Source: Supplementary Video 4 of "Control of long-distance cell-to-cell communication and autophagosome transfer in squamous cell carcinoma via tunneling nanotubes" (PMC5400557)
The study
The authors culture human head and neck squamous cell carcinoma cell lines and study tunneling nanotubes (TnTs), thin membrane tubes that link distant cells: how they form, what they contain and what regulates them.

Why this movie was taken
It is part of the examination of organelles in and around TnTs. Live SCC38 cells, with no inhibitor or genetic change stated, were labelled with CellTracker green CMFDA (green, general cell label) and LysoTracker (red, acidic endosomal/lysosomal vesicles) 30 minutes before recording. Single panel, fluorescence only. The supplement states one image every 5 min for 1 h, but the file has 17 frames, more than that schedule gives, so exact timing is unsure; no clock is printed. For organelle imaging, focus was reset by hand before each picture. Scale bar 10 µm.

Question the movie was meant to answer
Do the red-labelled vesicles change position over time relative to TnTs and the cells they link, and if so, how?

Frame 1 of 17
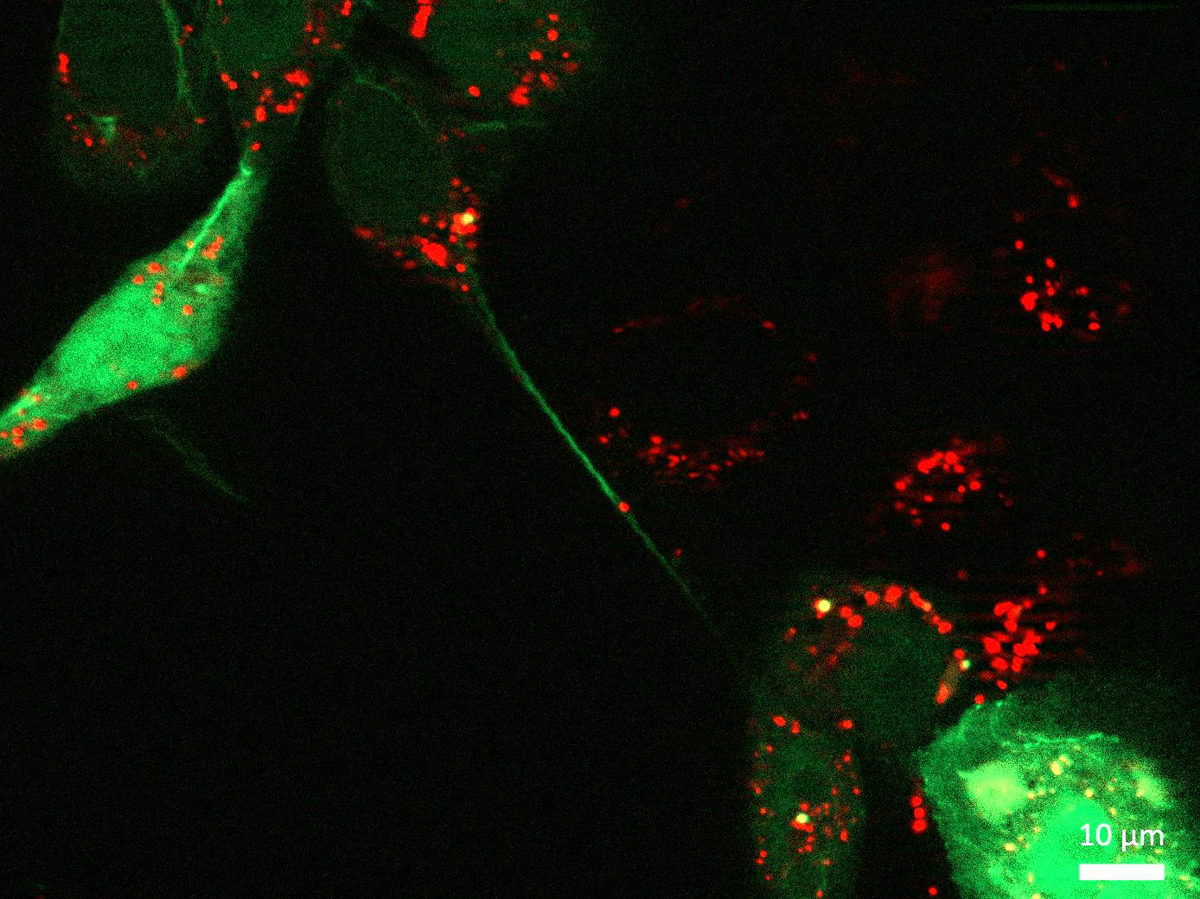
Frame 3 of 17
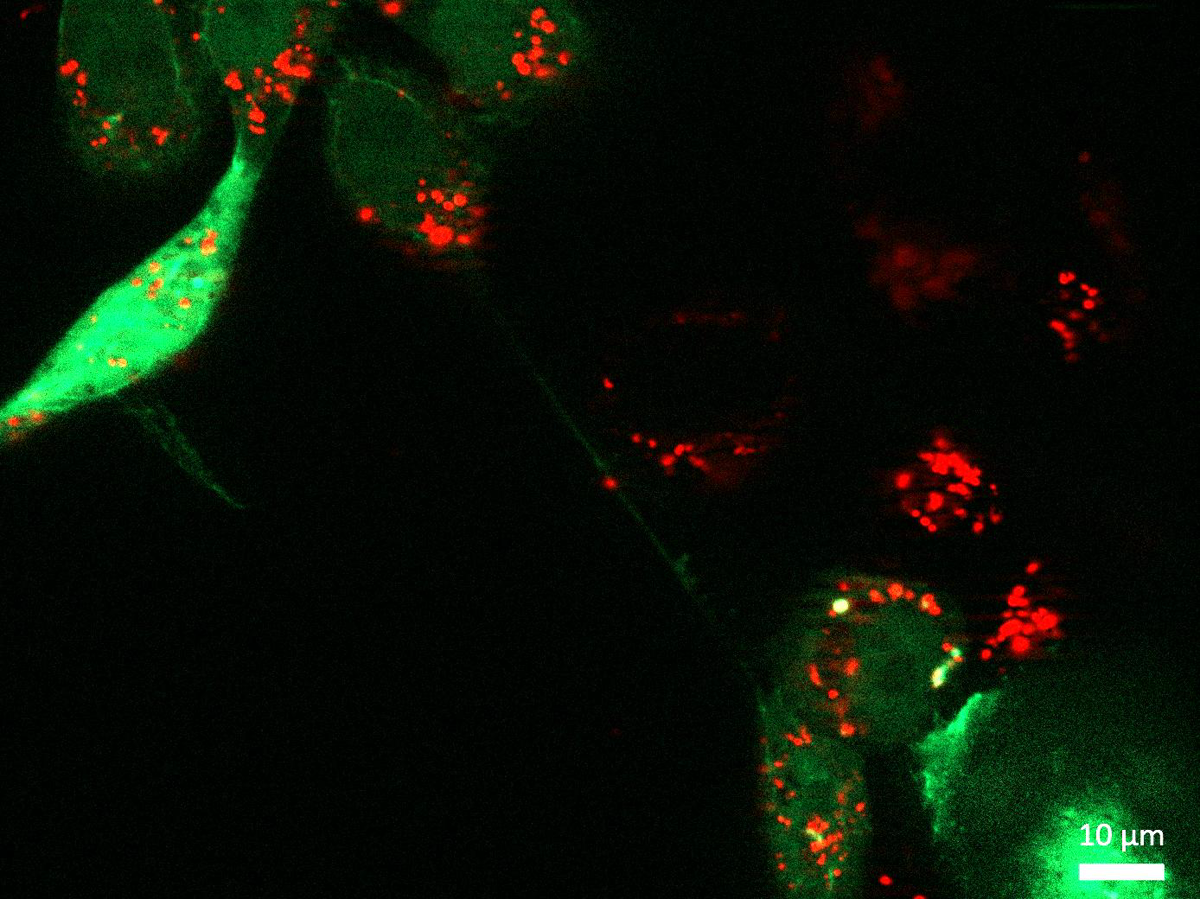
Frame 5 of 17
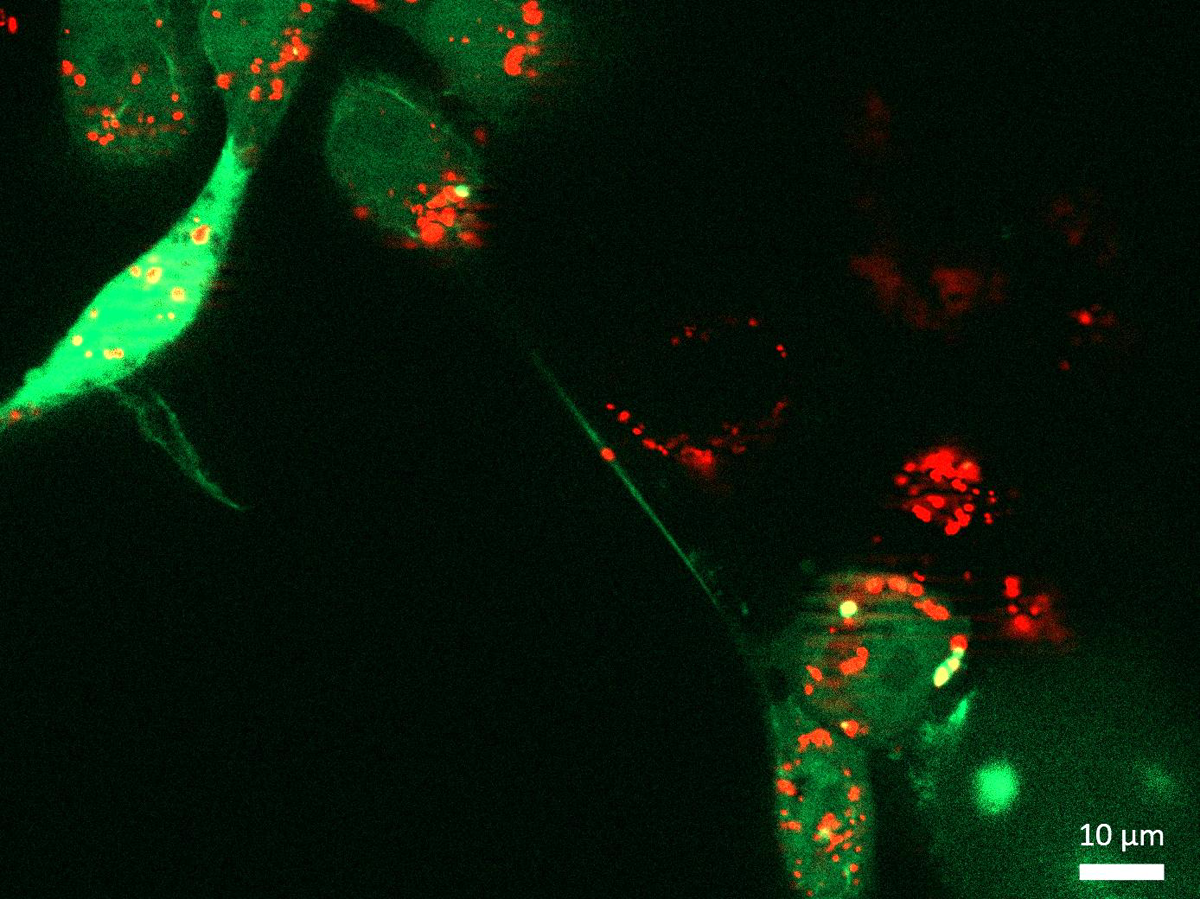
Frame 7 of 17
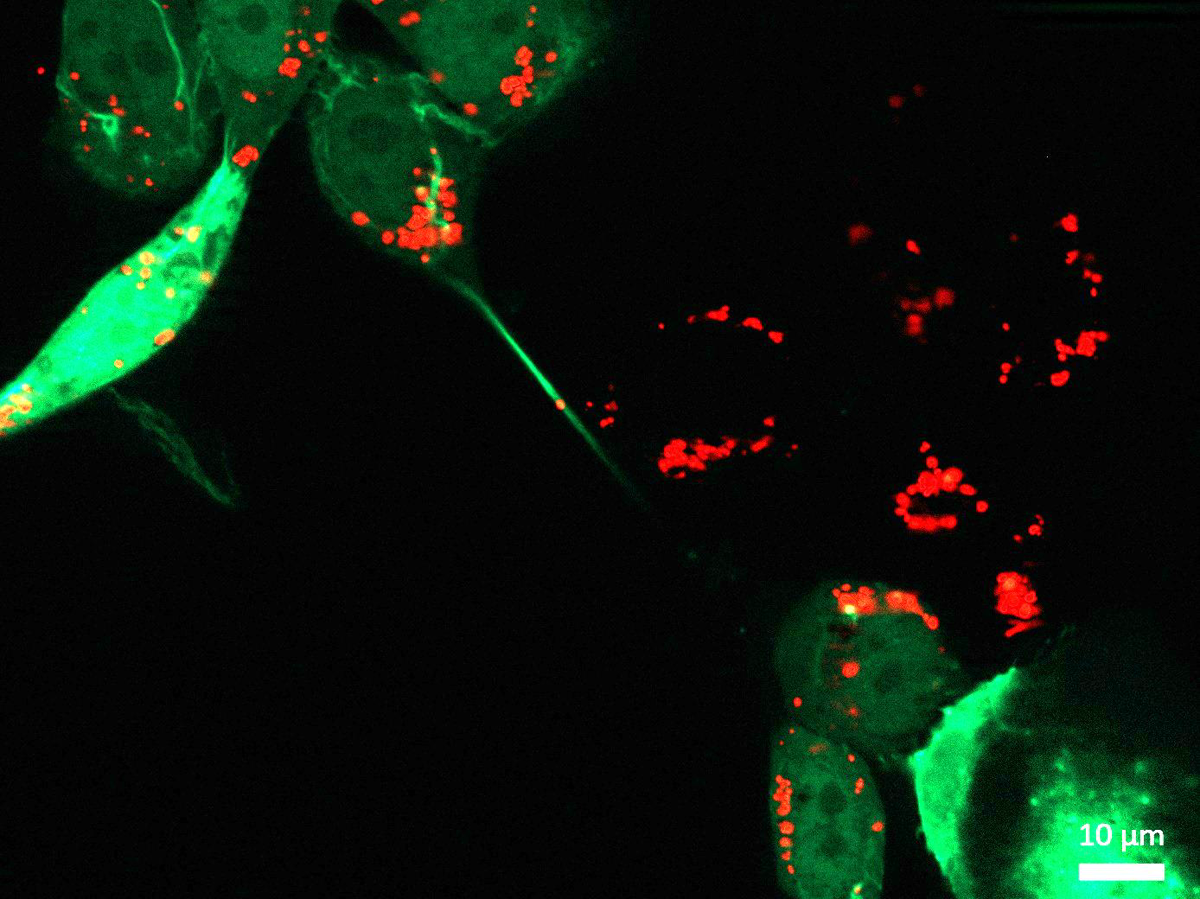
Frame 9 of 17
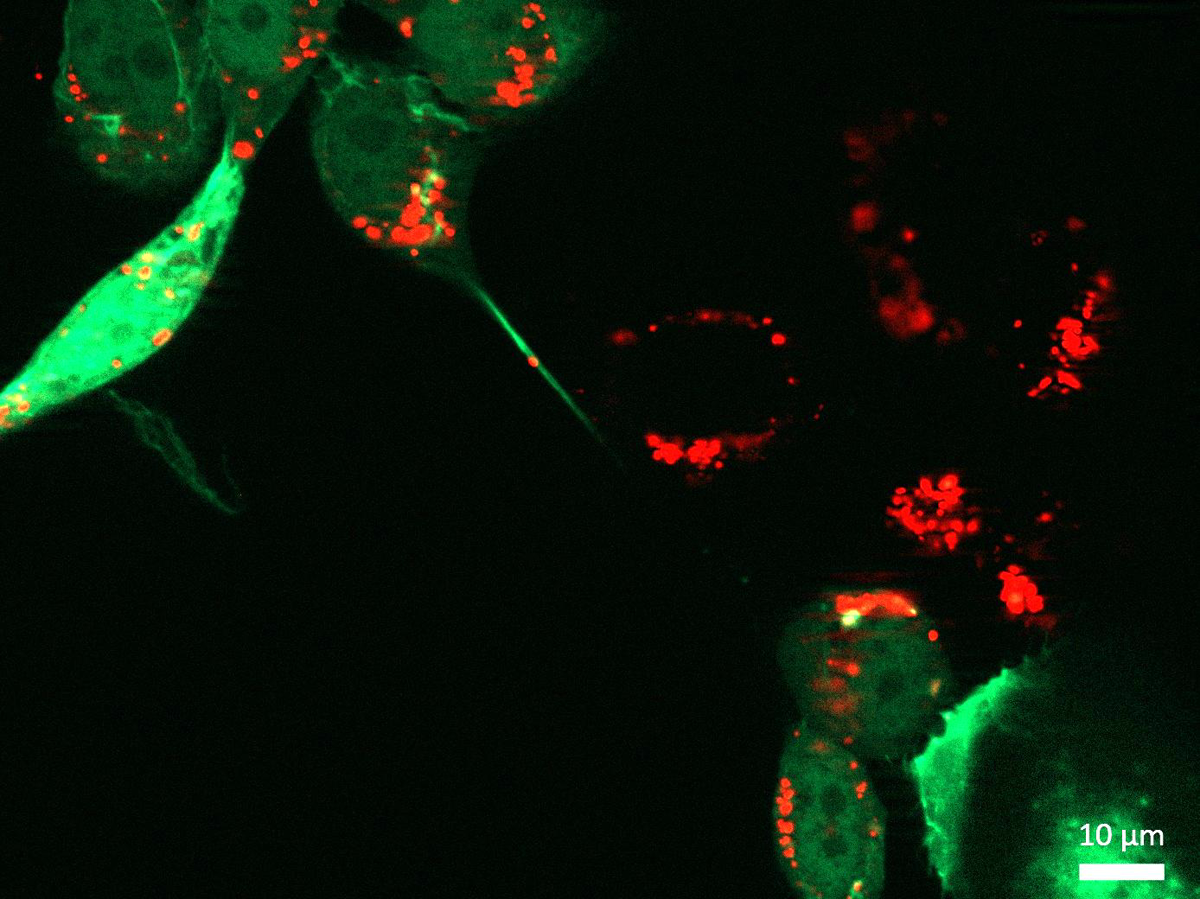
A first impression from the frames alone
The vesicle may mark the end of a retracting process that slides along a second, thinner tube. Seen: in several frames (clearest in 1 and 7) the vesicle lies close to where the CMFDA-bright upper part of the tube gives way to a dimmer lower part. Vesicle and bright stretch move together to the upper cell. The small side protrusion near the lower cells hardly moves in the early frames, and a faint straight process is still visible in frame 16. Known: cryo-EM work in neuronal cells showed that some TnTs are bundles of thinner individual tubes. Inference: the 'tube' could be two overlapping processes. The upper cell would reel in its own while the other stays as a track. This would explain the shared motion, the slow rate, the still far part and the lack of a visible break without any flow inside a lumen. Refocusing of a tilted tube is a serious alternative, because in frame 5 the stretch behind the vesicle is also bright.

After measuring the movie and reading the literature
Vesicle moves together with its nanotube
In this one filmed nanotube the acidic vesicle does not mark the end of a retracting process: green markings of the tube on both sides of it, up to about 5 µm beyond it, move with it toward the upper cell, while a side structure near the lower cells stays almost still; what pulls them is untested.

What could not be tested comes first: calibre, number of tubes and membrane versus core need z-stacks, bleach marks and separate labels. Everything below concerns one tube and one vesicle unless stated.

The paper shows this field (Fig 5B) as a vesicle migrating along a nanotube at 8 ± 1 nm/s. The first reader proposed that the vesicle marks the end of a process sliding over a second tube. I straightened the tube and asked what else moves.

On the upper-cell side a green, non-red varicosity stays 18.5-25.3 px (mean 2.7 µm) from the vesicle in 11 of 11 frames over 28 µm of travel. The near-perfect correlation is partly built in by the search window; the shuffled test is independent and agrees (r 0.83 co-moving, 0.15 lab-fixed, p 0.001). On the far side, texture 25-65 px beyond the vesicle also co-moves when frames 3-10 are pooled (r 0.56 against 0.03, p 0.001), with a bump near 5 µm in 9 of 9 frames 3-11. This evidence is weaker: frame-to-frame lags agree in only 5 of 9 pairs. It still speaks against the vesicle being the end. In frames 11-15 a filament folds at the upper cell's neck, which fits reeling, though the cause is not seen.

The reader was right that the far part lags. A side protrusion does not follow the vesicle in frames 2-6, and texture 100-150 px beyond it is better correlated in the lab frame (r 0.29) than with the vesicle (0.03). So the tube stretches, is paid out from below, or slides along another process; the movie does not choose.

The bright-to-dim step lies near the vesicle in 9 of 11 frames but almost vanishes in frames 4-6, and after allowing for focus stands out in 4 of 11, with opposite sign in frame 11. It is not evidence of two calibres. The process in frame 16 is only a stub at each end.

In Video 6, four of four tracked features move one way, the bead by the lower cell at about half the particles' speed; particle spacing widens, so motion is not rigid. Video 5 is similar but less clean. These are consistent with bulk motion and do not prove it; a train of cargos remains possible.

Bundled tubes with opposed tips are known (PMC6341166), as are buckling, pulling filopodia (PMC8960877). What is left as possibly new is one filmed nanotube whose cargo moves with its tube. The searches were limited to titles and abstracts.

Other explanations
R1. Vesicle at the tip of a retracting process (first reader). About 0.05. For: steepest drop near it in 9 of 11 frames. Against: co-moving texture beyond it; ratio near 1 in frames 4-6.
R2. Overlapping processes with the end farther down. About 0.2, a sub-version of reeling. For: still protrusion; lab-fixed r 0.29 at 100-150 px; side structures beside the tube. Against: no end or second line resolved.
R3. One tube stretching or paid out from the lower cell. About 0.5, a sub-version of reeling. For: graded speeds in Video 6 (1 tube). Against: vesicle-to-bump spacing grows only 42 to 48 px, so stretch is not local to the vesicle.
R4. Train of cargos or travelling swellings on a still tube. About 0.15. For: CMFDA marks could be swellings or dim organelles; Video 6 particles differ in speed. Against: fixed spacing of marks over 28 µm; filament folding at the neck.
R5. A single motor-driven vesicle on a still tube with fixed marks. Below 0.05; lab-fixed texture near it is about zero when pooled.
R6. Focus on a tilted tube. Contributes to the brightness step (about 0.5 that it explains most of its size): bright window shifts with focus and the distal fade in frames 7-11 is nearly lab-fixed. Does not explain co-moving texture across two focal settings (about 0.05).

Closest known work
Nearest opened: PMC6341166 (passages). Neuronal TNTs are bundles of individual tubes with tips from opposite directions, some with vesicles in the tips, and the authors hypothesise tubes extending and retracting between opposite cells. Same: the structural idea of the first reader. Differs: cryo-EM snapshots; no filmed co-motion of cargo with tube marks.
PMC8960877 (passages): filopodia buckle, coil, shorten and pull. Same: folding with pulling. Differs: not intercellular tubes with organelles.
PMC6334941 (passages): theory of a solid body moving in a membrane tube that is otherwise stationary; contrasts with the co-motion seen here.
PMC5544698 (abstract only): bulk movement of microtubules and docked mitochondria in growing neurites. Same logic, different system.
Left as possibly new: one filmed carcinoma nanotube in which an organelle called transported moves with its tube. Ten or fewer title/abstract searches cannot exclude prior reports.

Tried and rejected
Automatic red-peak seed lost the vesicle in frames 1-2; replaced by positions on the straightened tube. Plain far/near ratio has a wide null from focus; the focus-curve fit gave a step in only 4 of 11 frames, so the step is not used as evidence of calibre. Pairwise lag of far-side texture agreed in 5 of 9 pairs, so a pooled shuffled-shift test was used; this is a second choice of test and is weaker for that. The protrusion gave scattered lags on the straightened axis and was template-tracked instead. Video 6 automatic static-dot check picked different dots and is not a drift test. A continuous tube in frame 16 was sought and not found. Frame 17 is shifted about 70 px and was not used.

